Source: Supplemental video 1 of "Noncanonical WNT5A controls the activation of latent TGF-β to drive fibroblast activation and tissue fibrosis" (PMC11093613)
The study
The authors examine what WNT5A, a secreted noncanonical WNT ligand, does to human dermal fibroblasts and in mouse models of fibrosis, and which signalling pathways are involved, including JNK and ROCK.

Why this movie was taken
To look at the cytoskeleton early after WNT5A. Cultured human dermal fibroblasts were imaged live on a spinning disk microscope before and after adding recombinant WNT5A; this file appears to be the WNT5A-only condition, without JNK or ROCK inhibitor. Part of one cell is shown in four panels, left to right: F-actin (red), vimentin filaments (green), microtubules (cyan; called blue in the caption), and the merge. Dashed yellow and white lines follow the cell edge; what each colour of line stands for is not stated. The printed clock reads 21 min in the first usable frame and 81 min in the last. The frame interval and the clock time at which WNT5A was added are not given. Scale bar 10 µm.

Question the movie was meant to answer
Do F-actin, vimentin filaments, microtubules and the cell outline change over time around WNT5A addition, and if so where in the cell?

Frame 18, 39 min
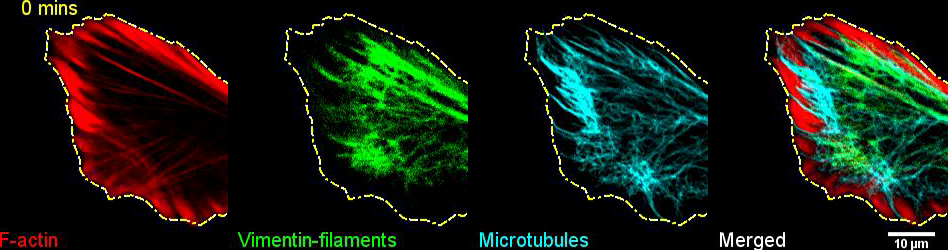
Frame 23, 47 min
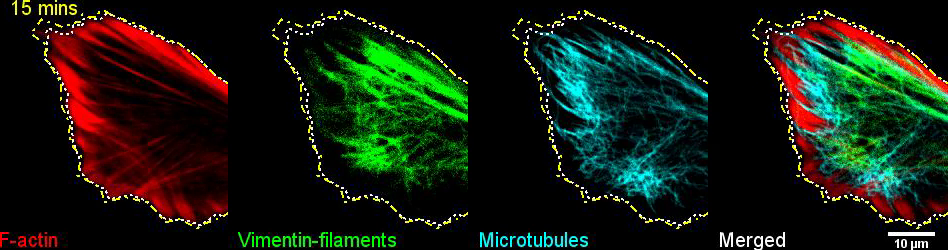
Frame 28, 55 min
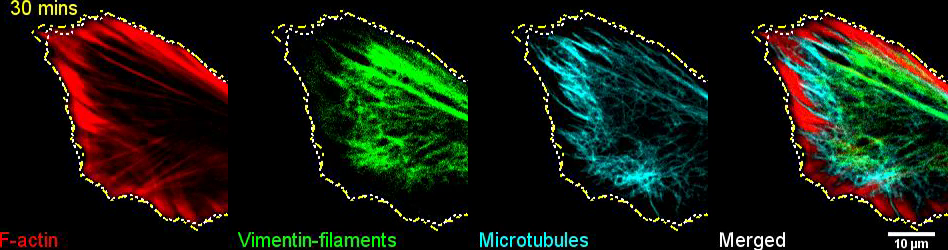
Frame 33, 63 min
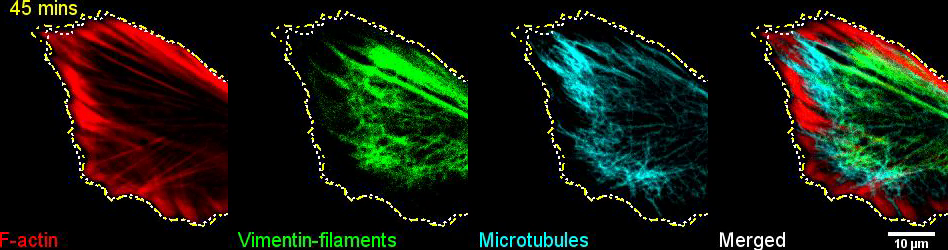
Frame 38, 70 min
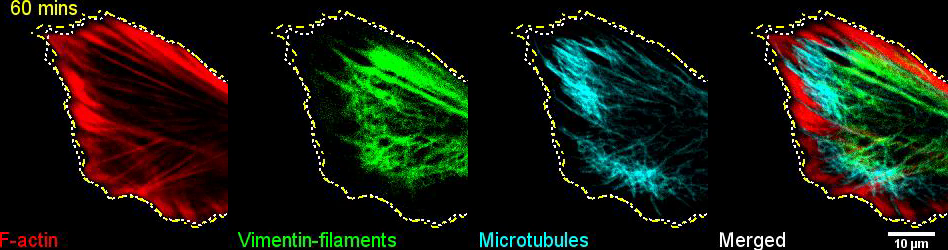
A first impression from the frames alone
Microtubules disappear region by region, and those beside dense actin last longest. Seen: after time zero the interior thins first (mainly by 30 min), then the bridge (45-60 min). The upper band and lower cluster fade only after 60 min, when total signal approaches half its starting value. Known: uniform bleaching would dim all regions in proportion. Inference: microtubules against the actin-rich margin are selectively protected (for example by cortical capture at adhesions, or by acetylation), or the interior is destabilised first. Interior loss had already begun before WNT5A, so the ligand may accelerate an existing drift rather than start it.

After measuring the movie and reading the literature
Cell interior loses microtubules first, before WNT5A
In one filmed fibroblast the microtubule signal faded first in the middle of the cell and latest a few micrometres inside its actin-rich edge, but the shift towards the edge began before WNT5A was added, and one cell cannot show whether actin or WNT5A causes the pattern.

What is missing comes first: there is no vehicle cell, no z-stack and no second tubulin label, and this is one cell.

In that cell (1 of 1) microtubules do fade unevenly. The interior loses about a third in the first 30 minutes, the bridge dips at 45-60 minutes, and the lower cluster holds near its starting level until 60 minutes, then loses about 40%. The upper band breaks the reader's order, losing a quarter by 30 minutes, and the bridge box partly recovers. Uniform fading, even with a clipped black level, predicts similar loss everywhere, so the reader was right that simple bleaching is not enough.

The process started early. Between -21 minutes and time zero the interior lost about 37% while the clusters brightened and the total stayed level. I read this as an outward shift of microtubules in the unstimulated cell. After WNT5A the interior rate is not detectably different at first, then slower; filament turnover is similar. Against this reading, total signal starts falling only after time zero, so WNT5A could add a net loss, as could a medium or probe change. The data do not separate these.

Is dense actin protective? Microtubules 12-24 pixels (about 2.5-5 um) from dense actin survive best, 0.92 at +60 minutes, and those beyond 40 pixels worst, 0.43. That fits the reader's picture. But pixels inside dense actin keep only 0.63, correlations lie within a shifted-map null, and distance from actin is also depth in the cell. Capture near adhesions is established elsewhere; here it is untested.

Focus or cell height is the strongest rival. Interior signal drops in one step across the pause, and interior F-actin rises threefold while microtubules fall, though vimentin there does not. The label, 1 uM SiR-tubulin, is a taxane-type probe that can be lost by efflux.

Neither other movie repeats the sequence (0 of 2). Microtubules barely change in s039 and retreat with a contracting front in s040. Figure 6A appears to show the s040 cell, although the text assigns Videos 2 and 3 to inhibitors, so the main movie's treatment is uncertain.

The paper reports microtubule decline at the contracting front, and the parts I opened do not describe this interior-first timing. What is left as new is a regional order in one cell that begins before the ligand. I score it low.

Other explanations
(1) Focus, tilt or cell-height change as main cause of the regional pattern: about 25%. For: the step at the pause; interior actin rises, and its relative sharpness falls 0.80 to 0.48. Against: interior vimentin does not fall (69 to 90), though vimentin display changed at time 0 (saturated pixels 761 to 1113). Rising microtubule sharpness is weak evidence because clipping of dim pixels raises it. 
(2) WNT5A causes the regional sequence: about 10%. For: net loss begins after time 0; lysates show more short tubulin at 30-60 min. Against: interior loss precedes WNT5A without detectable acceleration. WNT5A contributing to the net loss is more open, and is the paper's claim. 
(3) Protection of microtubules near adhesions: not tested here (no adhesion marker). For: retention highest 12-24 px from dense actin and lowest beyond 40 px; capture near focal adhesions is known. Against: dense-actin pixels themselves retain least of four actin classes at +60 and +81 (0.58, 0.48); correlations inside null; distance from actin is confounded with depth. It can coexist with the shift; about 15% that it matters here. 
(4) Probe loss, or taxane bundling by 1 uM SiR-tubulin: possible; s039 does not decline, so such loss is not inevitable in this set-up. 
(5) Uniform bleaching or clipping as the whole cause: under 5%.

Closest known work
PMC11093613 (source; passages, figures and supplement opened): same decline after WNT5A; differs in place (contracting front) and does not mention the pre-stimulus interior loss. PMC4995097 (passages opened): nearest for the protection idea, microtubules captured and stabilised beside focal adhesions by KANK1-talin; no WNT5A in the passages read. PMC6994698 (passages opened): SiR-tubulin signal lost through efflux or chilling; a label caution. PMC11217342 (search abstract only, not opened): KANK-linked microtubule targeting. Left as new: only the region-by-region order in one cell, starting before the ligand. Seven searches returned no such description, in openly licensed titles and abstracts only.

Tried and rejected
Rejected: uniform or clipped fading as sole cause (27); in-plane drift (26, 35); saturation (19). 
Corrected from my first version: (a) 'artefact' was not shown, so withdrawn. (b) 'Actin does not protect' was too strong: the same-pixel test in checks did not test 'beside'; the distance test in a check gives a near zone that survives longest. (c) The s039 pattern jump at the pause (0.03) was a stage shift; correlation is 0.93 after alignment (35). (d) Net signal does begin to fall after time 0 (35). 
Against my reading as well: lowest-actin tercile loses most at +60 (median 0.53, against 0.82 and 0.59), and the lowest-actin pixel class loses most at +30 (0.68). Against the reader: tile correlations inside null, and dense-actin pixels retain least by +81.

